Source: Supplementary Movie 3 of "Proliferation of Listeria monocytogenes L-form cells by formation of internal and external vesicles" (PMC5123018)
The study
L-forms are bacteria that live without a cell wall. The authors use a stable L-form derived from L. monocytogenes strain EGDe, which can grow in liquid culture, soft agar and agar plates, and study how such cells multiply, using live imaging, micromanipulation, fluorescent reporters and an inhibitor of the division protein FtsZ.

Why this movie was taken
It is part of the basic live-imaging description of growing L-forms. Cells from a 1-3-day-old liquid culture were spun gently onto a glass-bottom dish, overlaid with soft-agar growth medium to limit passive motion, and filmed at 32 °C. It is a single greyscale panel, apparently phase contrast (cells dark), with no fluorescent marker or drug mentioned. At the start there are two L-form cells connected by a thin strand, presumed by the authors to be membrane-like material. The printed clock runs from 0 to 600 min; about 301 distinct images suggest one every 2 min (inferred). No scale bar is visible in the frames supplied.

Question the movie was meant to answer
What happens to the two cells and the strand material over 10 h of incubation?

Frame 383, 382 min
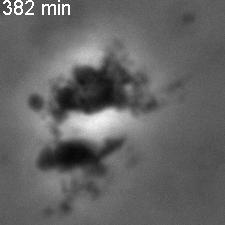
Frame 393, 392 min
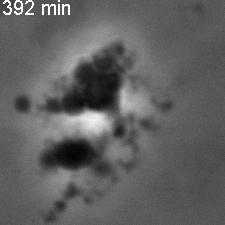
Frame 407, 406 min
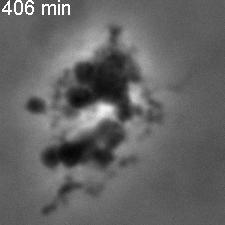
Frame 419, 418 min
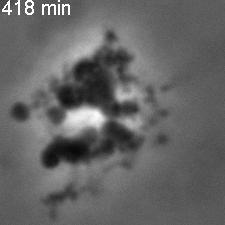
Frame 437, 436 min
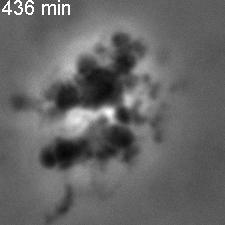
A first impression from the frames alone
An apparently isolated bead enlarges and darkens over several hours. The frames show a small bead with a clear gap to its chain that becomes larger and denser by 582-600 min. A thread to it was last clear at about 432 min. Either a very small body has become an independently growing cell, or it is being filled through a tether too thin to see. The first would set a low minimum size for a viable L-form unit; the second would show transport through a very thin tube. The frame edge cuts the bead late on, so its size is uncertain.

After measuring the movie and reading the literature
A small wall-less bacterial bead keeps growing
One bead about 1.5 micrometres wide at the end of a membrane strand of a wall-less Listeria cell grows to about 2.3 micrometres in four hours, partly after its thread can no longer be seen, but the movie cannot show whether it was really cut off or alive on its own.

L-forms are bacteria without a wall. Here the larger Listeria L-form puts out a strand whose end bead swings about at the left of the field, and the first reader saw that bead grow while apparently isolated.

What cannot be decided comes first. Independence needs the thread to be cut or the bead bleached, and viability needs the bead to be cultured. Neither can be done on this movie.

What is seen is one bead in one movie. It can be followed nearly frame by frame from about 330 min, with a doubtful stretch at 348-362 min when it touches the chain. Its half-maximum diameter, measured along rays the frame edge does not cut, rises from 14.5 to 22.2 px; 12 of 12 late images exceed all 15 early ones. With the bar in Fig. 1c that is about 1.5 to 2.3 um, a 3.6-fold sphere volume. Growth is uneven, with no net gain at 516-576 min, and contrast dips before ending highest.

Focus worsens over the same period. Yet blurring early images shifts diameter by half a pixel at most and makes the bead paler, the opposite of what happens. The same measurement finds no growth in a detached sphere in Movie 1 and almost none in a fixed dot in Movie 2. One outlying body in Movie 2 enlarges, but its isolation was judged by eye. So detached bodies do not all grow, and no rule follows from these counts.

Isolation is plausible but unproven. A ridge score finds the thread in 9 of 9 images at 418-434 min and stays at control level afterwards. Blurred copies of those images still give 8 or 9 of 9, so blur alone does not explain the loss. A thinner thread, or one running out of the focal plane, remains possible; the bead also stays close to the aggregate. Slopes before and after the loss overlap.

The idea of a very small viable unit fails. The bead starts at about twice the volume of a walled rod, 0.89 um3, within the known 0.5-30 um range.

The source paper says strands become cell-like, shows cytoplasmic exchange through them, shows this bead unmarked in Fig. 1c, and draws separated strand progeny in Fig. 6. Bead strings that detach and give growing daughters are known in Exiguobacterium. What remains new is one size curve, partly after the thread is lost from view: an ordinary case of a known process.

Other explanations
1. Growth fed through an unseen thread: about 45%, overlapping with the best explanation. For: thread seen to 432 min, cytoplasmic exchange in FLIP. Against: ridge score falls to control level later, and simulated blur does not explain that. The slopes before and after do not discriminate.
2. Focus change only: about 7%. For: sharpness falls as size rises. Against: diameter hardly responds to blur and contrast should drop, yet is highest at the end.
3. Fusion with another bead or strand collapsing onto it, for part of the gain: about 10%. For: small bud on the bead at 426 and 434 min, chain contact at 356-362 min, and uneven growth. Against: no fusion event seen in the frames viewed after 436 min (a check and the strip).
4. Osmotic swelling: about 8%. For: no dry-mass measure. Against: the core ends darker, whereas swelling should dilute it.
5. Very small minimum viable unit: not supported. At 1.5 um (about 1.7 um3) the bead is already about twice the 0.89 um3 of a walled rod; viability untested.

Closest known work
Nearest: PMC5123018 (source, opened): same strain, same movie; strands turn into cell-like elements, strands conduct cytoplasm, the model includes separated extracellular progeny. Left as new: only a size-time curve for one bead, partly after its thread disappears from view.
PMC10963365 (opened, passages): Exiguobacterium protoplasts form strings of beads that detach and fragment; filtered daughters grow in fresh medium. Same sequence in another species; differs in that growth was shown for filtered populations.
PMC3368840 (opened, passages): Listeria L-forms 0.5-30 um, walled cell 0.89 um3; deals with internal vesicles.
PMC4244569 (opened, passages): L-forms of several bacteria release progeny by shape deformation; no single separated bead measured in the passages read.
PMC8692008 (abstract only): blebbing or tubulation in Streptobacillus.

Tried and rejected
Edge-model fit: hit its bounds in the last frames, replaced by half-maximum rays. First Movie 1 control started in the wrong place, redone. Focus-only: tested by blur and de-trended correlation (rho 0.05), rejected as main cause. My earlier statement that growth was steady at the same rate is withdrawn: there is a plateau at 516-576 min and the before/after slopes are too uncertain to compare. My earlier view that loss of focus alone could hide the thread is weakened by the blur test. Aggregate dark area rises 1601 to 7378 px but is affected by halo and focus, so it is not used as proof. Low minimum size: rejected on scale. Literature searches: checks.

